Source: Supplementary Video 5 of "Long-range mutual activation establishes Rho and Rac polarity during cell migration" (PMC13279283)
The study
The authors use optogenetics, mechanical perturbations and modelling in neutrophil-like HL-60 cells to ask how the GTPases Rac (front) and Rho (back) are positioned at opposite ends of a cell.

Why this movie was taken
It tests the role of mTORC2, using cells lacking its core component Rictor. Three confocal clips are joined: (1) local light activation of Rac through opto-PI3K (labelled Opto-Rac, red in the legend); (2) osmotic shock, with water added to the medium (70% final); (3) micropipette aspiration. The last two are used to raise membrane tension. Blue is AnillinRBD, a biosensor that binds active Rho. In the first and third clips the Rho biosensor is on the left and the membrane dye CellMask (black on white) on the right; the layout of the second clip is not confirmed. In the third, the drawn lines and arrow presumably mark the pipette and pulling direction. The printed clock is in seconds and probably restarts with each clip. Scale bar 10 µm.

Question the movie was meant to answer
In cells without Rictor, does the Rho biosensor signal change, and where, during local Rac activation, osmotic shock or aspiration?

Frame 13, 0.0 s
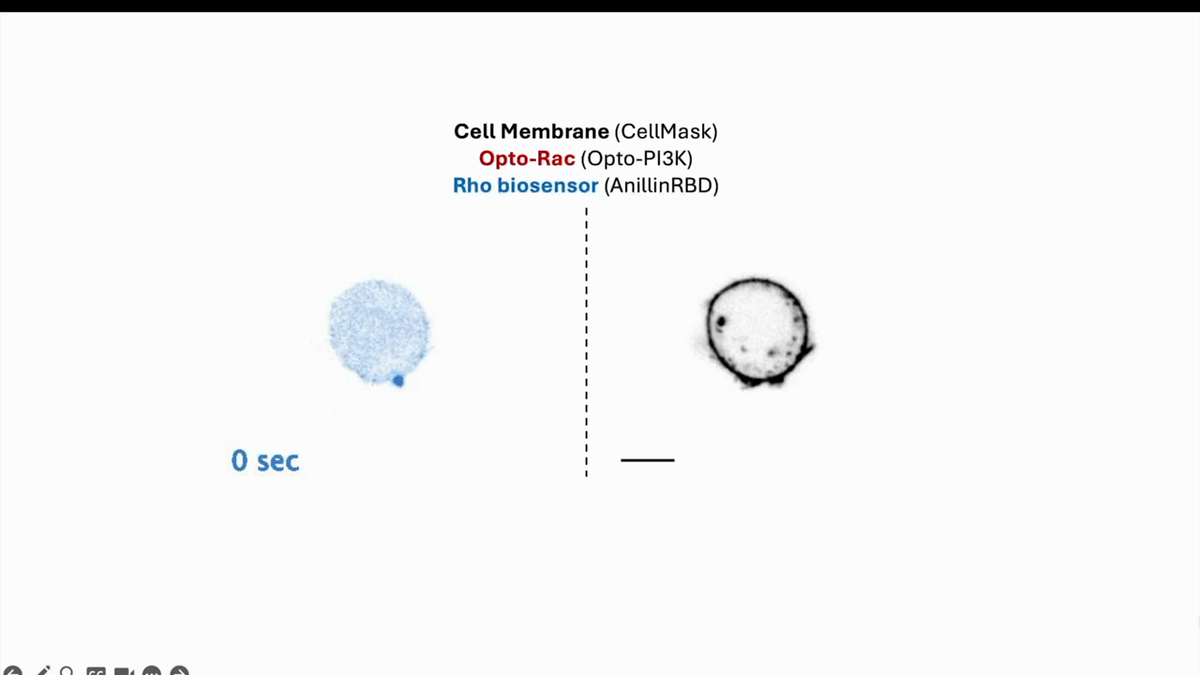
This neutrophil-like HL-60 cell is resting and nearly round, with little active Rho at its cortex before stimulation. In a migrating neutrophil, PI3K lipids switch on Rac at the front, where branched actin pushes the membrane outward, while Rho drives myosin contraction at the back. The two programs antagonise each other locally, yet they must also be coordinated across the cell. Membrane tension is a candidate long-range signal: protrusion raises it, and in earlier work on neutrophils, stretch activated mTORC2, which restrained further actin assembly. This cell lacks Rictor, so it cannot assemble working mTORC2. Light-recruited PI3K will switch on Rac on one side, to test whether Rho still responds elsewhere.

AnillinRBD, which binds active Rho, is spread through the cytoplasm with no clear cortical rim, so most of the sensor is unbound. The exception is one bright spot at the cell edge, beside a patch where CellMask shows thick, ruffled membrane. That spot may be a small Rho-active contractile remnant, perhaps a uropod-like tail, though piled-up membrane or sensor aggregate could look similar. CellMask-positive puncta inside are probably endocytic vesicles. No opto-Rac site or protrusion is visible yet, so this is the baseline.

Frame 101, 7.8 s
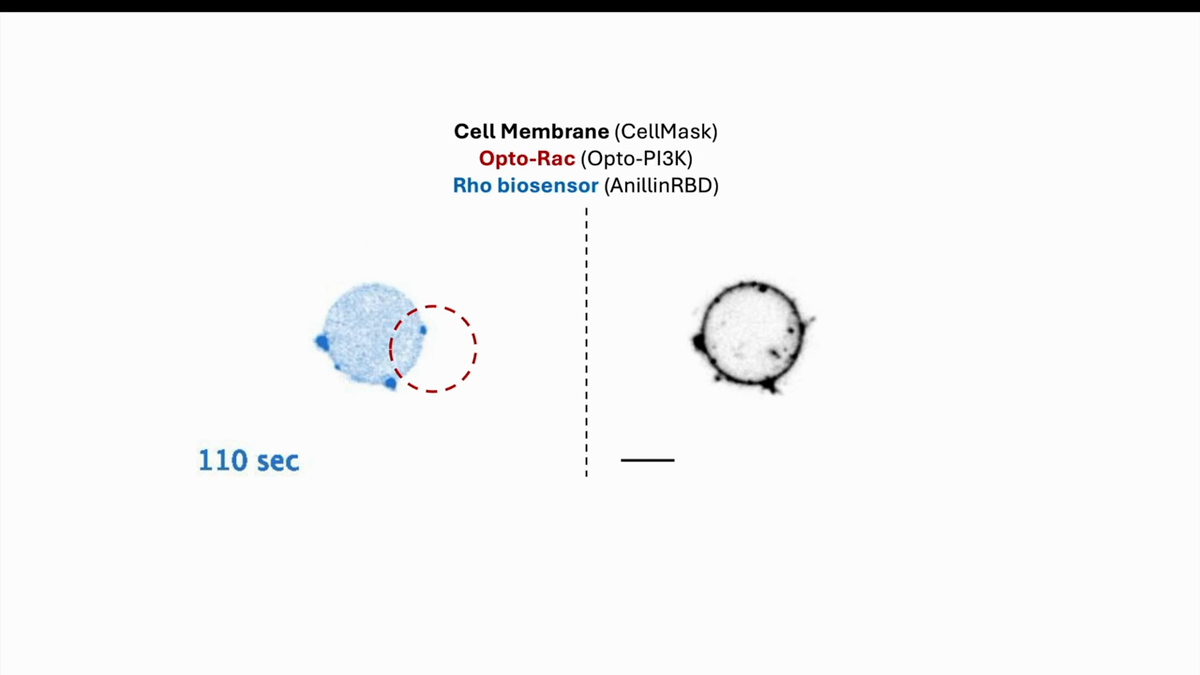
Light is now recruiting PI3K to one side of the cell, with the target circle present from 50 s, but neither a Rac-driven protrusion nor a broad Rho response has developed by 110 s. The illuminated edge stays smoothly curved, so actin assembly there is probably still too weak to push the membrane out. Without that push, tension may have risen little, so this is not yet a fair test of the missing mTORC2.

AnillinRBD remains mostly cytoplasmic, with no crescent at the far cortex. It does gather in a few small spots: the original one persists, a small one appears by 30 s, before the light target, and a larger one brightens opposite the light between 80 and 110 s to about 3.5 times the cytoplasm. Even that one covers only a narrow arc, and the cortex around it stays near the cytoplasmic level. Another spot appears inside the illuminated zone by 100 s. The larger spots coincide with CellMask-dense knobs, so they may be small contractile protrusions or simply folded membrane carrying more sensor. Their scattered positions, and the early onset of some, argue against a purely light-directed Rho response.

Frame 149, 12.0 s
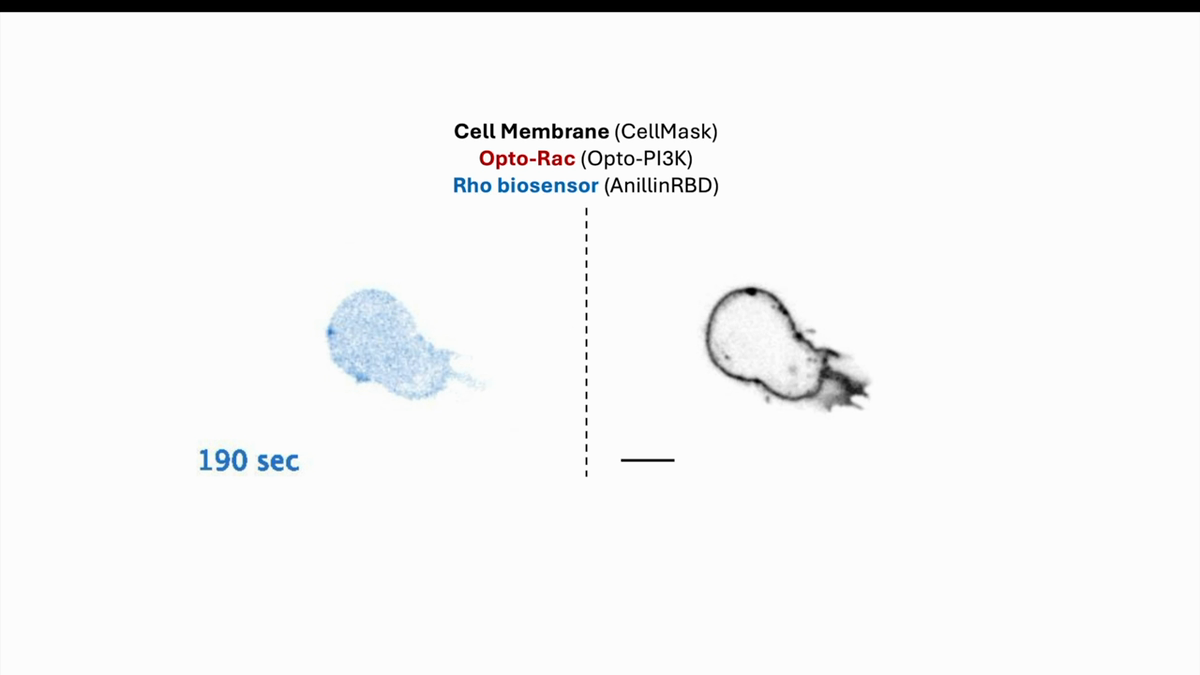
Rac-driven actin assembly has now built a protrusion on the illuminated side, and Rho does not visibly answer at the back. A ruffled, CellMask-rich sheet first appears beside the target at 150 s, probably joined to the cell outside the confocal plane. The target circle is gone by 170 s, yet the front keeps growing: the body pushes into the sheet from 180 s, and by 190 s a round rear and a bulging front are joined by a waist. The front program therefore outlasts its light input, perhaps through Rac feedback or actin already nucleated.

The rear membrane loses its knobs and becomes smooth, consistent with protrusion drawing on folded membrane and raising tension, though tension is not measured here. AnillinRBD stays cytoplasmic, with no rear crescent or clear enrichment at the waist. Its spots fade as the knobs shrink, leaving weak remnants, which favours folded membrane or small local structures over a growing back program. In the companion movie of Rictor-containing cells under the same kind of light input, the rear brightens clearly in seven of eight and the sensor lines more than half of it in all of them. Here no more than about a quarter of the rear is enriched, which fits a need for mTORC2 in linking protrusion to Rho.

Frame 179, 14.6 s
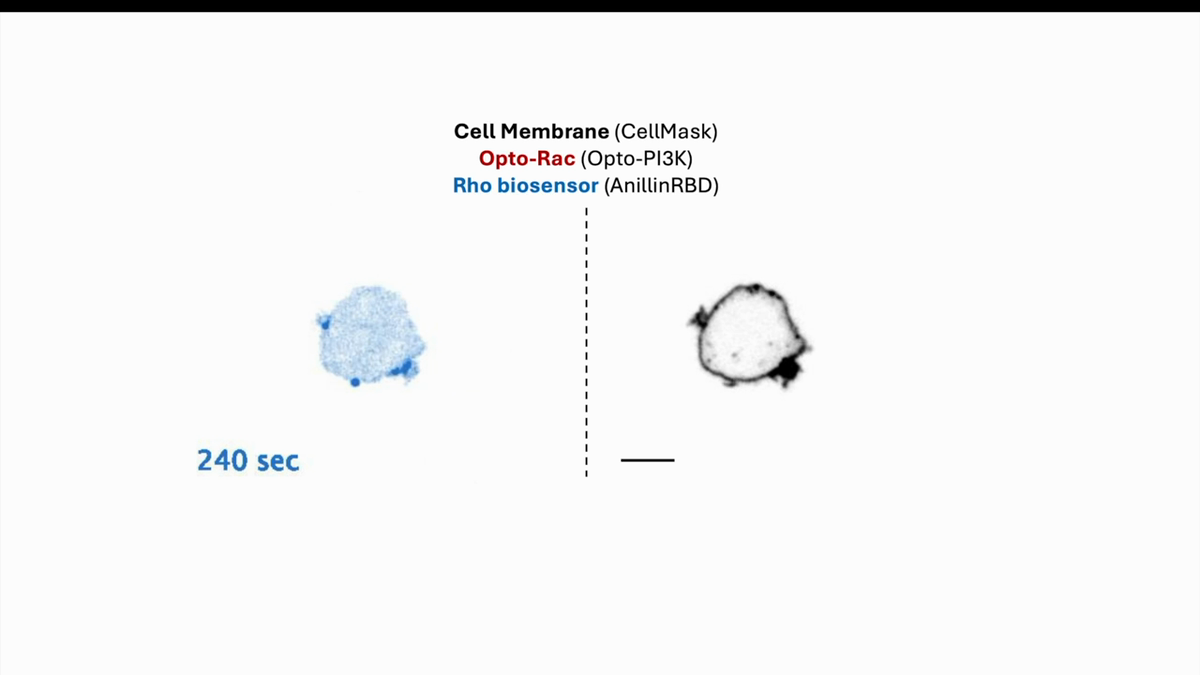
The cell is now losing its Rac-driven front. At 200 s the waist has filled out into a taper, but the sheet still holds the cell at about 34 µm from rear to tip. By 220 s it is back to about 25 µm, nearly round, and the ruffled sheet has collapsed into a dense CellMask-rich knob. The light target had disappeared before 170 s, so opto-PI3K input has probably ended, and the front outlived it by some 40 s before branched actin gave way and cortical tension pulled the cell round. The freed membrane piles up, and a second knob emerges at the former rear by 230 s, consistent with falling tension.

AnillinRBD builds up in the collapsing front from 210 s and reaches about four times the cytoplasm at 220 s. Rho may be rebounding there once Rac's antagonism lifts, helping the front contract, but stacked membrane would also concentrate the sensor, and the two rise together. At the rear, small AnillinRBD spots brighten at 200 s, while the cell is still extended, and one does so before the knob appears there. That weakens my folded-membrane explanation: some spots may be genuine local Rho activity. Still, no broad rear crescent forms, either late in protrusion or during retraction.

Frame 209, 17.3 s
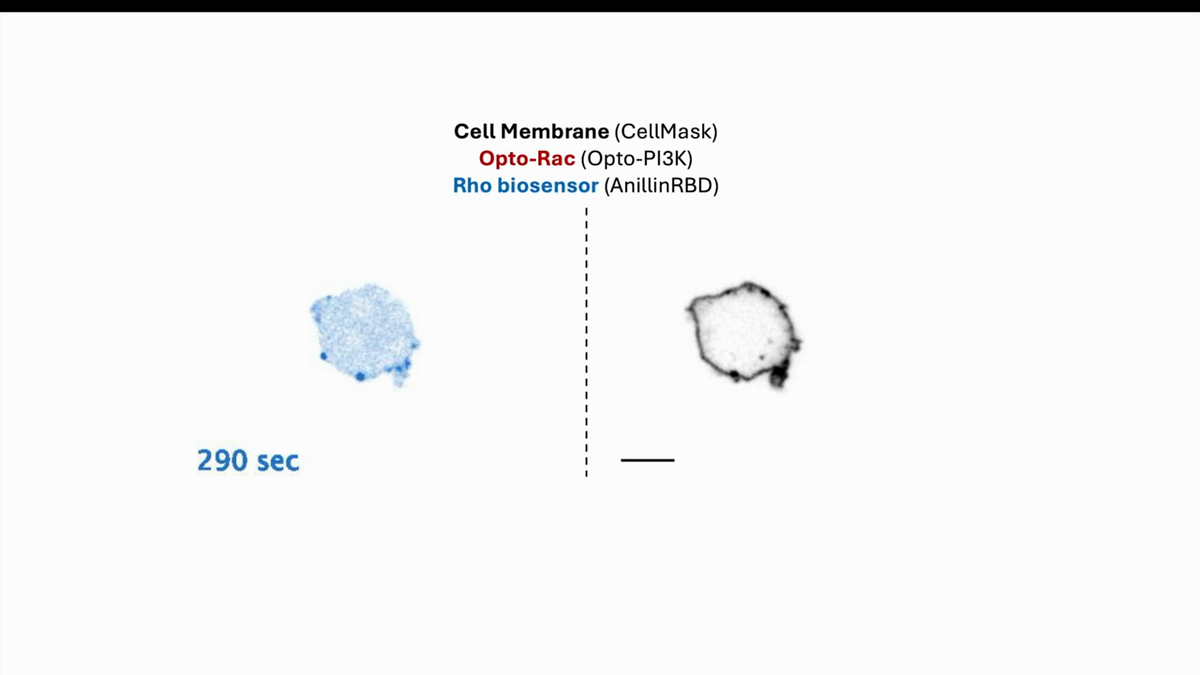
The cell is settling back toward its resting state, taking up the membrane left from the retracted front, while Rho stays patchy. The dense front knob loosens by 260 s and remains as a smaller ruffled tuft. At the former rear, cytoplasm fills the base of the second knob, which by 280 s has merged into a blunt corner of the cell body. Weak residual actin pushing or cortical contraction could drive this reshaping.

AnillinRBD in the front knob falls to about twice the cytoplasm at 260 s as the membrane loosens, then partly brightens again by 270 to 290 s although CellMask there keeps thinning. The first fall fits stacked membrane; the return does not, so brief local Rho pulses at the old front are plausible. Two small spots behave differently: one on the cortex between the knobs persists throughout, and another, nearer the rear, is present from 250 s with no obvious CellMask knob beneath it. That one supports genuine local Rho activity, although sensor clustering remains possible. These spots never spread into a crescent, so the Rictor-deficient cell still shows no organised Rho back.

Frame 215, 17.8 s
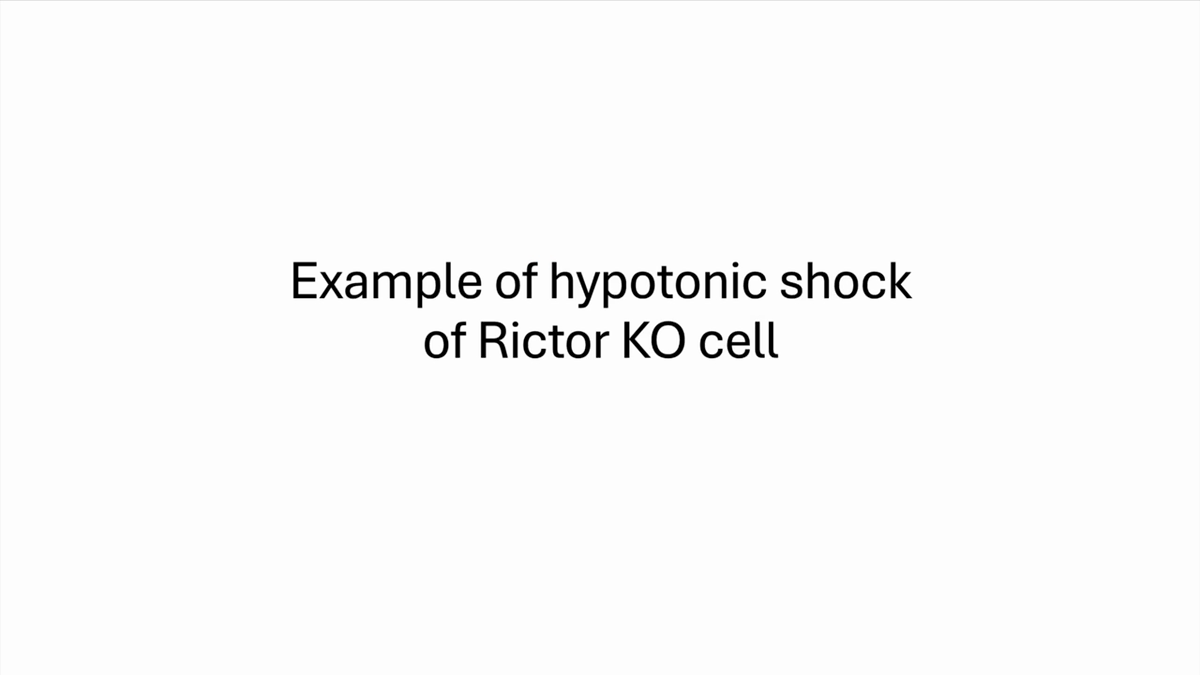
The light-activated Rac test ends here, with no cell in view now, so nothing new has happened to report. At 290 s the first cell still carried only isolated AnillinRBD spots and a leftover membrane tuft, without an organised Rho back.

The next test in Rictor-deficient cells is hypotonic shock, which bypasses the Rac-driven front. Water entering by osmosis should swell the cell, use up folded membrane and raise tension all around rather than from one side. This matters because the missing Rho back could have come from a protrusion that raised tension too little. If swelling also leaves AnillinRBD cytoplasmic, a missing mTORC2 link becomes more likely; a cortical rim would point to another route to Rho. Swelling also dilutes the cytoplasm and can trigger calcium and ion-channel responses, so membrane enrichment relative to cytoplasm will be more telling than overall sensor brightness.

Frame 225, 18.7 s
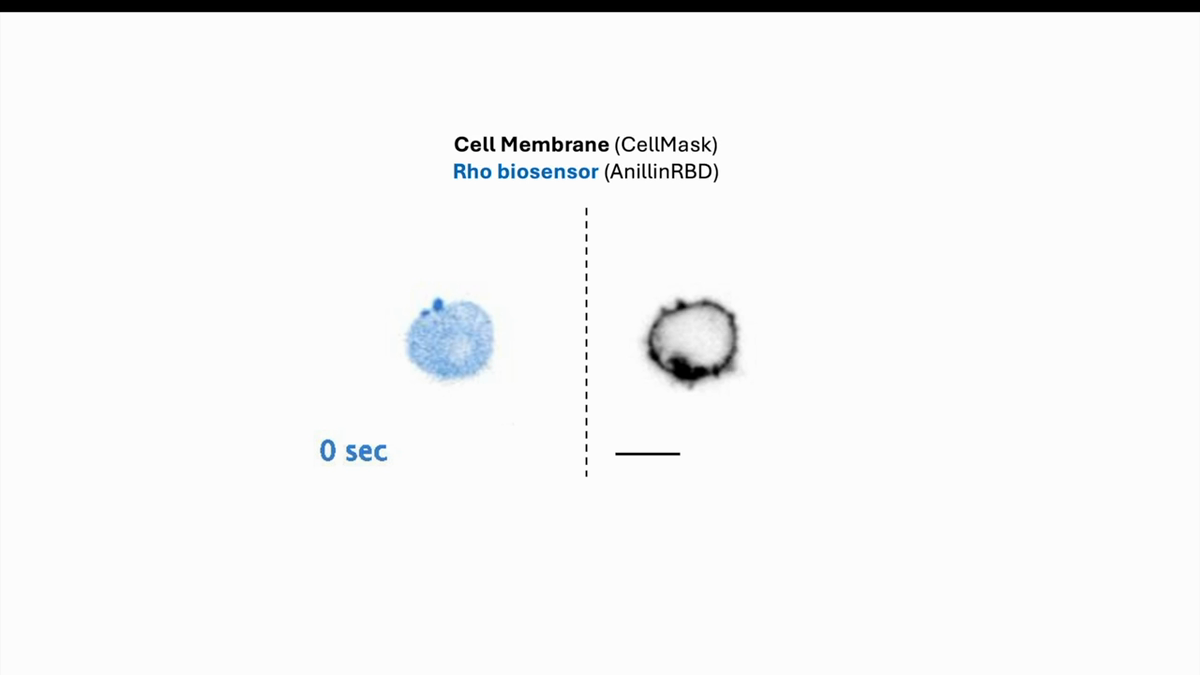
This new Rictor-deficient cell still has slack membrane and little active Rho around its cortex, so 0 s looks like a starting state with little or no swelling, though the moment of water addition is not marked. The cell is nearly round, about 13 µm across. CellMask shows a beaded, ruffled edge and one dense patch reaching inward, probably folded membrane, perhaps with endocytosed dye. That reserve matters: swelling can first unfold it, delaying or blunting a rise in tension.

AnillinRBD is mostly cytoplasmic, with a paler area inside that may be the nucleus. Two bright spots sit on small membrane knobs roughly opposite the dense patch, while the patch itself shows no matching sensor enrichment. So CellMask-dense membrane does not necessarily concentrate the sensor, which weakens my folded-membrane explanation and makes local Rho activity more plausible, though sensor clustering remains possible. Because these spots are present at the start, only new or broader cortical enrichment would count as a response to shock.

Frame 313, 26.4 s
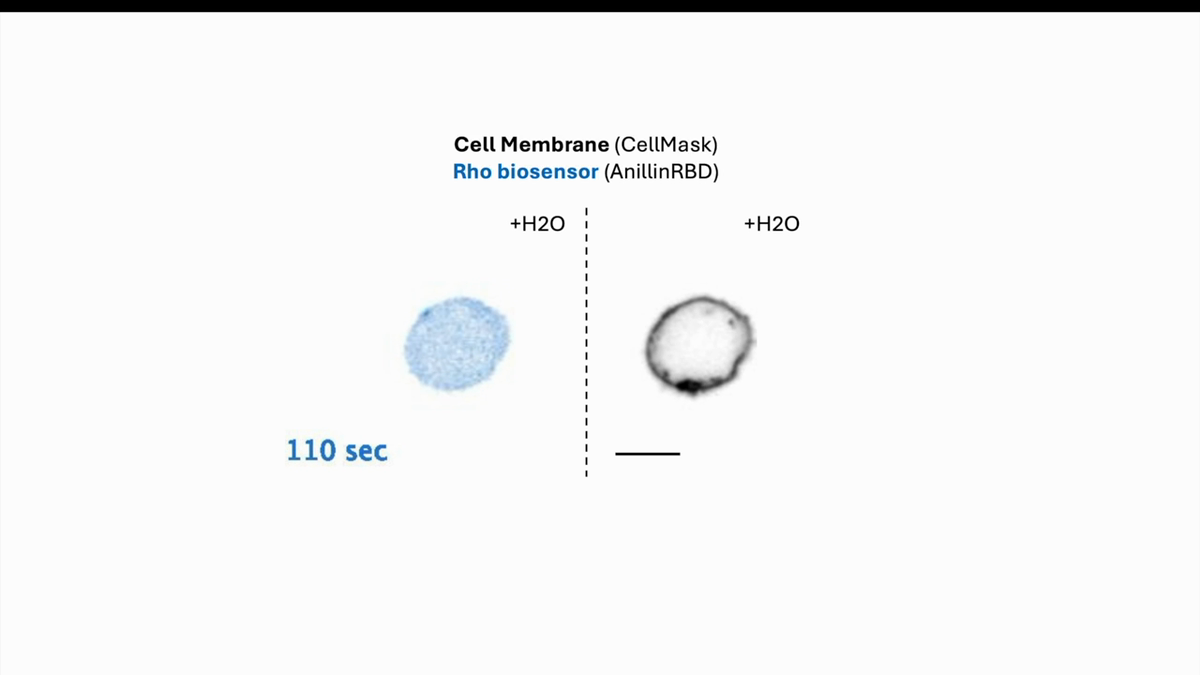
Water is now swelling this Rictor-deficient cell and unfolding its membrane reserve, but Rho does not visibly respond. The +H2O label is absent at 50 s and present at 60 s, and the cross-section is steady until then and about a fifth larger at 60 s, so the earlier frames are a true baseline. The cell bulges unevenly, with corners at 60 and 80 s, one where a small membrane tuft already stood, and the rest probably where the cortex yields first. By 110 s it is a smoother oval of about 17 by 14 µm with a cross-section almost 40% larger. The CellMask-marked edge loses most of its beads and becomes smooth, consistent with rising tension, although the dense patch shrinks without disappearing. In earlier work on these cells, dilution to 70 mOsm raised membrane tether force but 140 mOsm did not (PMC4900667), so so much water probably suffices.

AnillinRBD stays mostly cytoplasmic and pales by about 40%, as the volume gain predicts, with no clear rim; the edge is only about 1.3 times the interior, from 1.1 before. One of its two spots weakens before water is added; the other fades to a trace by 110 s as its knob flattens, so lost folds or lost local Rho activity could explain it. The missing strong response now extends beyond Rac-driven protrusion, fitting a need for mTORC2 downstream of tension.

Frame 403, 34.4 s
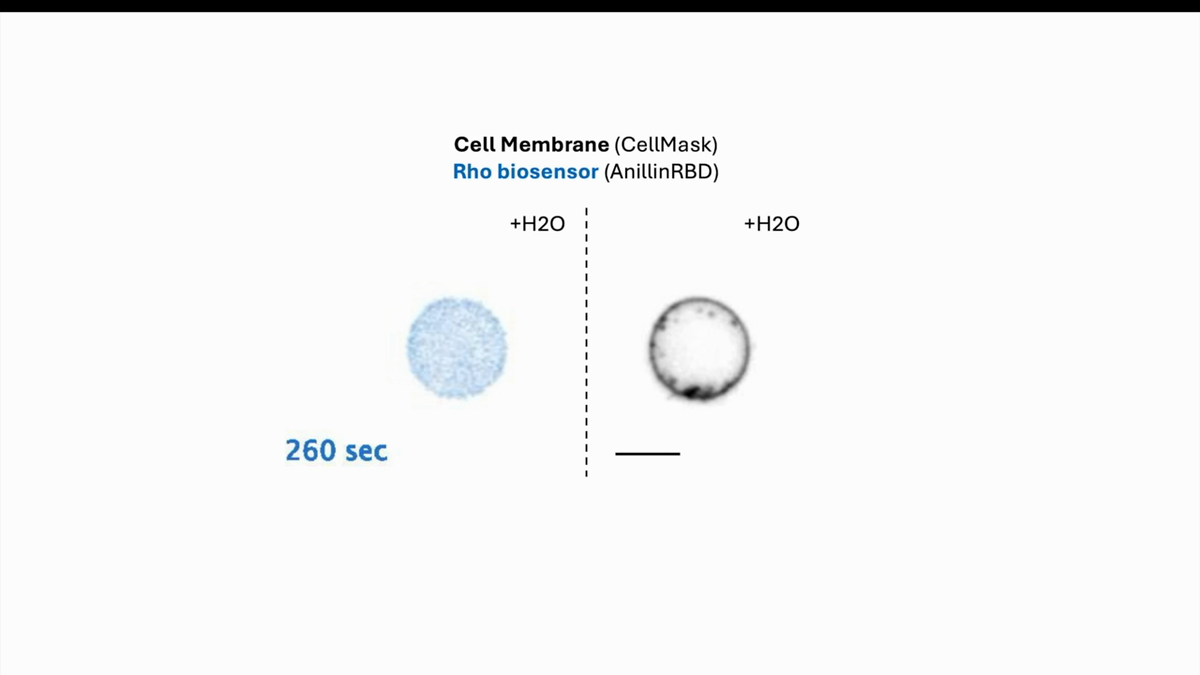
The swollen Rictor-deficient cell has reached a plateau and still mounts no strong Rho response, which argues against my having simply looked too early. The corners and flattened side present at 110 s are gone by about 160 s, leaving a near-perfect sphere about 16 µm across. Its cross-section then barely changes up to 260 s. Such rounding is expected when internal pressure is balanced by tension acting evenly around the surface. Neutrophils can recover volume by exporting ions, but no shrinkage is visible here.

The CellMask edge is now a thin, smooth line, though the dense patch and several puncta just inside it persist. These may be trapped folds or endocytosed membrane, so some reserve could still limit tension. AnillinRBD loses its last obvious spot by 130 s. What remains is a faint edge bias, about 1.3 times the interior overall and 1.4 on the half facing away from the dense patch, with none beside the patch. It may be weak residual Rho activity, or only the nucleus displacing cytoplasm. In the companion movie of Rictor-containing cells the same edge reaches about 1.6 to 3.2 times the interior in all eight. This strengthens the case for mTORC2 linking tension to Rho. The sensor also pales more than the small further swelling explains, probably by bleaching, which the edge-to-interior comparison allows for.

